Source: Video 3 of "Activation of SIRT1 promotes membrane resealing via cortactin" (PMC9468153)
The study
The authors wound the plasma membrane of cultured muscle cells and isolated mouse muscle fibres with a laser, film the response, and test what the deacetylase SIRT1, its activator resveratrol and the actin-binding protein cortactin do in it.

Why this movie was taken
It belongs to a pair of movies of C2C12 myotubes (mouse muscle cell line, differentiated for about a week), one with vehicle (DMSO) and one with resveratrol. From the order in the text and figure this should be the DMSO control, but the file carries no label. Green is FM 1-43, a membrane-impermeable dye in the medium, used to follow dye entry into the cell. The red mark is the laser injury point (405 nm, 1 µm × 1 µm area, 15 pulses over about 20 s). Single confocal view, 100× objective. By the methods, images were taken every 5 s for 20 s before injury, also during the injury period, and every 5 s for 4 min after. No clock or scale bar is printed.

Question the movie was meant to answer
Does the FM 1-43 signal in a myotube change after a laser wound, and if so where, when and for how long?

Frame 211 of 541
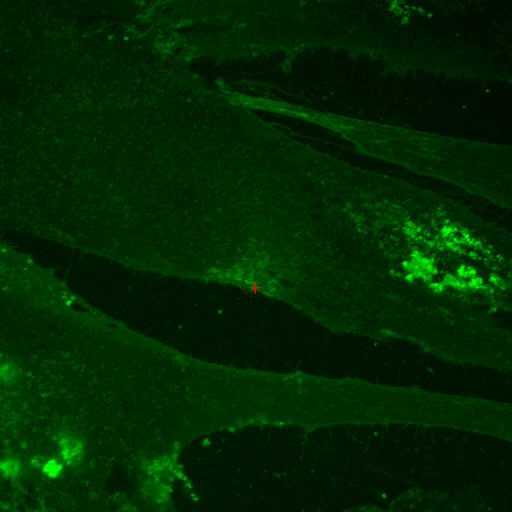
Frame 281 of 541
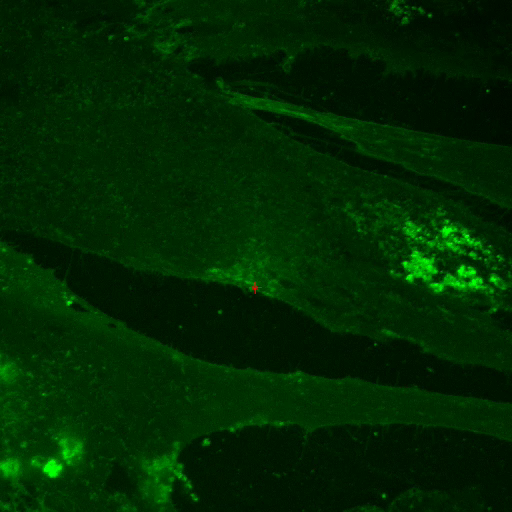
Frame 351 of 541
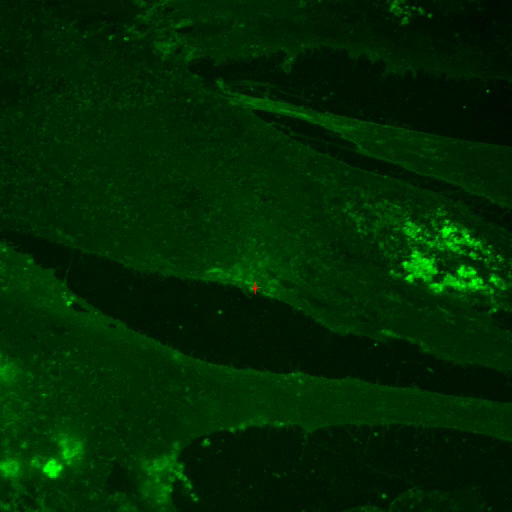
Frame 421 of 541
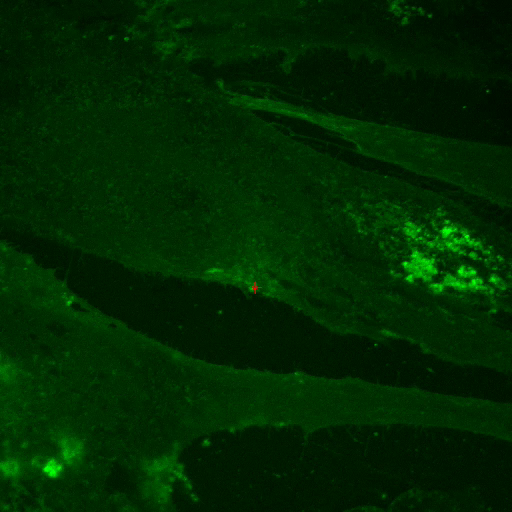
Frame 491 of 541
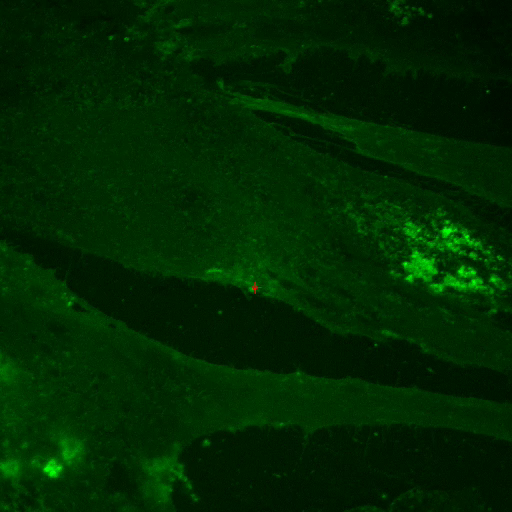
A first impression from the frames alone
A small labelled protrusion appears at the wound edge late, after most dye entry, and does not retract. Seen: after the FM 1-43 cap has formed, a faint nub appears beside the aim point. It lengthens until roughly frame 390 and is still present at frame 541. It is broader than the fine spikes elsewhere on the same edge. Established: blebs usually round up and retract, and repair plugs can protrude from laser wounds in muscle cells. Inference: its appearance while net dye entry is falling suits repair material, a membrane extension or actin-driven remodelling better than direct ejection by the laser. The background does not mention such a structure. Slow focus drift could reveal a pre-existing basal process instead, because other edge detail also sharpens late.

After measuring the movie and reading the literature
Small membrane protrusion grows at a muscle wound
In one laser-wounded muscle cell, a small finger of membrane about 1.5–2 µm long grew beside the wound from about a minute after injury and was still there when the film ended, matching the small injury-site protrusions the authors already report in their supplement.

What is missing comes first: there is no z-stack, no actin label in this cell and one wound. The cause of the structure is therefore untested.

What is seen is clear. Before the laser fires, the membrane beside the aim point is smooth. Dye then floods in as a cap. About a minute after the first pulse a faint nub appears just left of the mark, extends obliquely into the gap and is still there in the last image. The file repeats each image about ten times, so there are 55 real time points. With drift removed, the process ends 6–8 pixels beyond the pre-injury edge, roughly 1.5–2 µm if the figure's scale bar applies. More than half of that reach is present by image 18, when the local dye cap peaks; most of the brightness comes after image 24. Mean signal over the whole field rises until about frame 380, so the first reader's 'net dye entry falling' holds for the cap only.

Some measurements cut the other way. The edge just right of the wound also moves, by up to 5 pixels at the loosest threshold, and one distant point by 4, although most of the edge moves by 2 or less. Focus changes: a reference dot fades and distant structures blur. The sharpness of the wounded edge away from the wound is nearly unchanged, so focus alone is unlikely but not excluded. A repair cap is another rival; in human myotubes it is established by about a minute. Slow growth without retraction argues against a bleb.

Repeats are poor. None of four other inspected movies shows a persistent protrusion. The resveratrol myotube shows a small one by eye, apparently transient, but the measured reach starts at 2–3 pixels, peaks near 4 and ends at 3–4, so no drug difference can be claimed. Compression, saturation or short length limit the other three.

The source paper already contains the phenomenon. It says small membrane protrusions were frequently seen at the injury site and looked like small lamellipodia, and gives this as its reason to study cortactin. Fig. S5 shows actin filling a wound by 150 s and a small protrusion by 280 s. A review describes later actin-rich protrusions in other cells.

I conclude that this is most likely (about 60%) the authors' own injury-site protrusion, seen in one control myotube with a membrane dye. It adds a single-cell time course and nothing more. Figs S1 and S2 were not opened.

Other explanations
1. Repair cap or plug (membrane material outside the resealed sarcolemma), about 18%. For: human myotubes form a dense annexin-rich cap beyond the original sarcolemma after laser ablation, and over half of our final reach is present by u18, close to that timing. Against: that cap is in place by about 65 s, whereas this process is thin, oblique, beside the aim point, and gains most of its brightness after u24.

2. Focus drift revealing a pre-existing basal process, about 16%. For: the gap dot fades from 98 to 70, bright-cluster sharpness falls 37.9 to 27.8 and the lower myotube edge 9.1 to 6.3, mostly after u36; fine spikes appear elsewhere late. Against: sharpness of the wounded edge away from the wound is 6.97 at the start and 7.04 at the end (range 6.8–7.7), the nub rises before most of the blur, and reach is largest at the wound. Not excluded.

3. Bleb or laser-ejected debris, about 5%. For: specks appear beside the cross from about frame 80 and the nub grows towards one. Against: slow growth, no rounding or retraction.

4. Display, compression or marker artefact, about 1%. The process is oblique and present in many independent images; the marker is fixed.

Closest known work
PMC9468153 (source, opened) is the nearest: same cell line, laser method and time scale; a late small protrusion at the injury site. Differs: actin-GFP rather than FM 1-43, a cell not stated to be a myotube, no time course. Left as new: only a single-cell time course in a myotube with a membrane dye.

PMC8509258 (review, opened by passage): actin-rich protrusions after resealing, and filopodia-like protrusions at HeLa wounds 10–15 min after injury acting as scaffolds for shedding. Same: late protrusion at the wound. Differs: slower, other cells.

PMC8877144 (opened by passage): annexin cap protruding from laser-wounded human myotubes. Same: wound-local structure outside the sarcolemma. Differs: formed within about a minute, annexin label.

PMC6636100 (opened by word search): only the abstract's F-actin enrichment in HeLa matched; no protrusion passage found.

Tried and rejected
Column-wise edge tracing gave false jumps where debris specks lie under the edge; replaced by a connected-mask distance measure at three thresholds. Drift as the cause: rejected, too small and corrected. Retraction of the neighbouring edge leaving a fibre behind: rejected, because the tip lies 6–8 px beyond the pre-injury edge. Focus change: measured, present, not excluded. A resveratrol difference in protrusion lifetime: not supported by measurement. Video 10: script failed, no result.

